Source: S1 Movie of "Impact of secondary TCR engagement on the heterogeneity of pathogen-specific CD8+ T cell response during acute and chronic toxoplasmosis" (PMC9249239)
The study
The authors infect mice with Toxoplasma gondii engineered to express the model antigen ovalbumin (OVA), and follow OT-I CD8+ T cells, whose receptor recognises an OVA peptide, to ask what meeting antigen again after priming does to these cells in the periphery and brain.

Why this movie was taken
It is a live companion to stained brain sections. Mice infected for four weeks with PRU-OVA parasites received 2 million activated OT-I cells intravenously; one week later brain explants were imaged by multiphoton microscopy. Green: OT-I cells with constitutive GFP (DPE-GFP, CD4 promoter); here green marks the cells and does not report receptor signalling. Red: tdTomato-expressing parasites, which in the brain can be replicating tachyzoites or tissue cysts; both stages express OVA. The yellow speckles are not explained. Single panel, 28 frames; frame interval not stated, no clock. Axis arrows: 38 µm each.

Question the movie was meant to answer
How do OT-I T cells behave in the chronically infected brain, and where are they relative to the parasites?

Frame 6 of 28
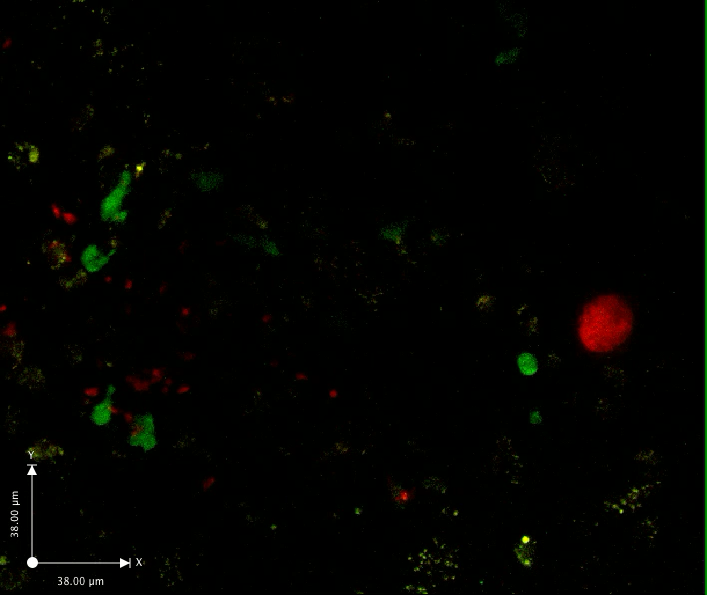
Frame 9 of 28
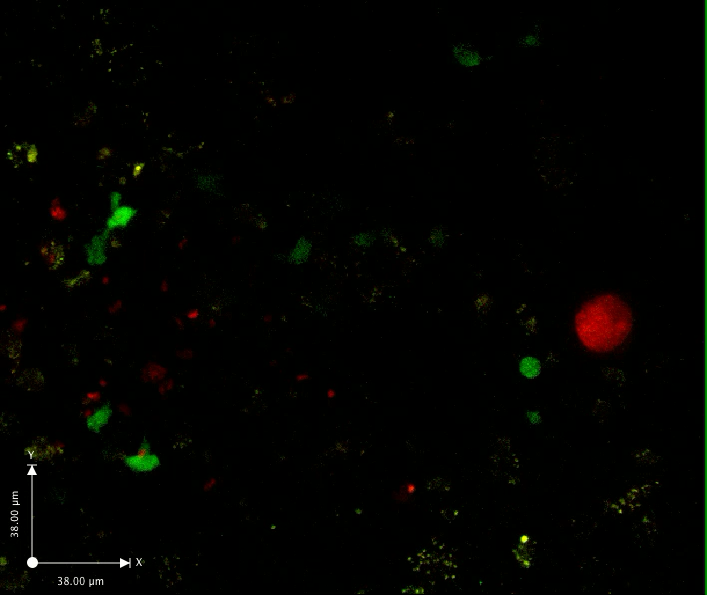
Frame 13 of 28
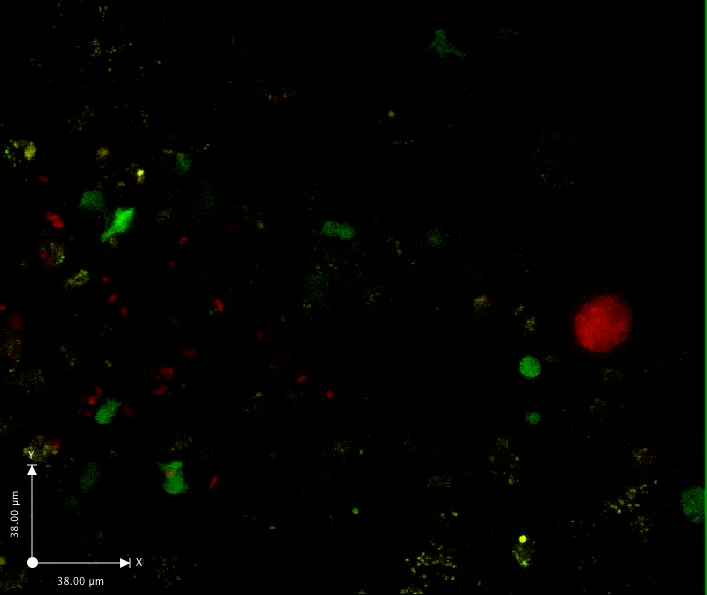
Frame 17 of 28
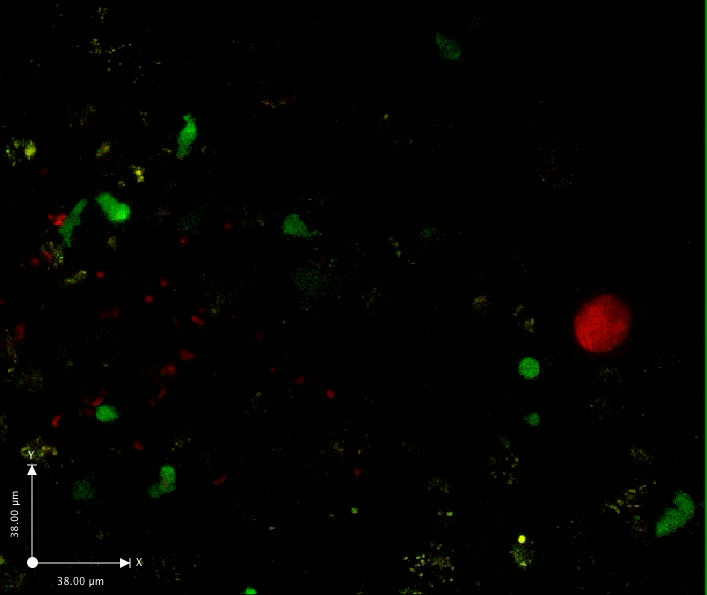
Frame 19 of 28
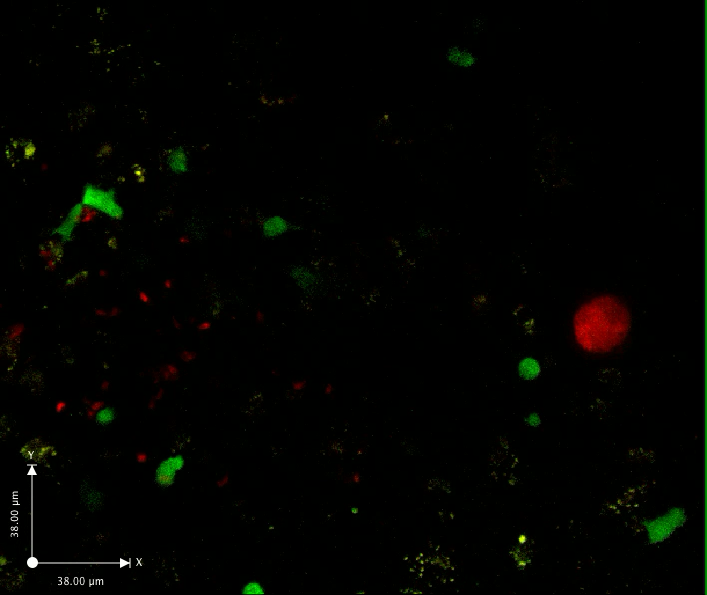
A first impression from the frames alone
A crawling OT-I cell transports tdTomato parasite material and keeps migrating. The tdTomato spot follows the cell through several turns and shape changes over more than 20 µm. It changes from a position near the tail base to one inside the cell outline, and is still there when the cell slows and dims. Chance overlap is unlikely over that path. Infected CD8+ T cells are known in acute brain infection. Here the carrier would be a parasite-specific effector in chronic infection that is neither arrested nor obviously killed. It could be a live intracellular parasite, an attached parasite, or membrane or debris taken from a target. Each has a different consequence: spread, failed defence, or trace of a past kill.

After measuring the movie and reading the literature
A crawling T cell carries a parasite-sized body
In a Toxoplasma-infected mouse brain, one of about sixteen tracked T cells crawls for fifteen frames with a parasite-sized red body moving with it, which fits the authors' own remark that infected T cells can be seen in this movie.

What cannot be settled comes first. The movie has no depth data and no marker of parasite health or T cell signalling, so whether the red body is inside the T cell, alive, or recognised is untested. The one indirect test, a hole in the green where a vacuole would displace GFP, is met in frames 8-12 and fails in frames 13-21.

What is seen is real, in one cell. Of 16 OT-I track segments, one keeps bleed-corrected red for 12 frames running; four others reach 5-8 frames, and those checked by eye part from their red bodies. The carrier leaves a parasite cluster around frames 4-6 and crawls right and down with a body of about 3-4.6 by 2-2.6 um, like the free red bodies. The body shifts from tail base to cell centre to the opposite end. It is not bleed-through and the field does not drift.

My first evidence was too generous. A spot searched for only inside the cell must follow the cell: nine control tracks treated that way give step correlations of 0.26-0.70, against 0.76 here. A red track built without the cell outline repairs this. It lands within 0.5 um of the same spot in all 14 later frames, with no competing red body nearer than 9.7 um, and still correlates at 0.76 (p 0.0002). Its weak point is a 7.1 um jump at frames 12-13. Free red bodies are mostly slow, but I had understated their range: with a wider linking limit 1-2 of about 20 move 20 um or more. Red is also common near these cells. So the case rests on shared turns, not on overlap or distance. Both colours vanish together at frames 21-22, so the reported dimming is better read as loss of focus.

I put physical carriage at about 92% and an infected T cell at about 65%; attachment, a tail fold, or engulfed remains stay open.

The finding is not new. The source paper says infected OT-I were 'readily identified' in this movie; its only figure of it, Fig 4F, is a still without this cell. Schneider and colleagues filmed immune cells shuttling parasites in acute brain infection and note that explant imaging had already identified T cells trafficking parasites in chronic infection. What is left is one measured example of an OT-I cell that keeps moving with such cargo.

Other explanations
1. Attached outside or held in a tail fold: fits frames 8-12 and the lack of a later GFP dip; fits the central position in 15-17 less well; ~17%. 2. Membrane, debris or a dead parasite from a target: whole-parasite size argues weakly against it, tdTomato alone cannot exclude it; ~10%. 3. Chance overlap of cell with separate red bodies: presence of red is common here, but a green-independent red track gives the same co-movement and competitors are 9.7 um or more away; ~4%. 4. A free, gliding parasite on the same route: a few free bodies may move this far (1-2 of about 20), but it would have to copy each turn; ~4%. 5. GFP bleed-through or yellow speckle: excluded by red/green ratio and by movement.

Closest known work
Nearest opened: PMC9249239 (source), which already says actively infected OT-I are seen in this very movie. Next: PMC9765297 (Schneider 2022, opened): in acute infection CD45+ infiltrating cells shuttle tdTomato+ parasites in brain (infected 3.35 um/min, uninfected 7.70), and infected T cells are mostly CD8+; carriers were not shown to be antigen-specific CD8+ cells. Its discussion says brain-explant imaging has already 'identified T cells trafficking parasites during chronic infection'; the original works I tried could not be opened. It also cites T cell infection at contacts with antigen-presenting cells (PMC3704215, not open). PMC3174247 (opened): chronic explant imaging; passages read did not mention infected T cells. Abstracts only: PMC4446200 (hypermotile infected NK cells), PMC3983043 (invasion against phagocytosis). Left as new: one measured example, fifteen frames, in an OT-I cell.

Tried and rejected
Spot tracks in checks jumped to neighbouring parasites: discarded. Outline-confined correlation judged non-discriminating after controls and replaced by the mask-free track. Free-body limit of 7.8 um withdrawn. The first control run in a check crashed and was rerun in a check, where one control (middle cell) gave no track. Lower-right control in a check was invalid (track on yellow speckles). GFP exclusion as enclosure test: inconsistent. Second possible carrier, lower middle frames 4-11: a motile red body meets a green cell that leaves view; it has its own red halo and moves on without clear green; not counted. Upper-left cells frames 15-24: contact, then separation. Speed in um/min not computed: frame interval unknown.

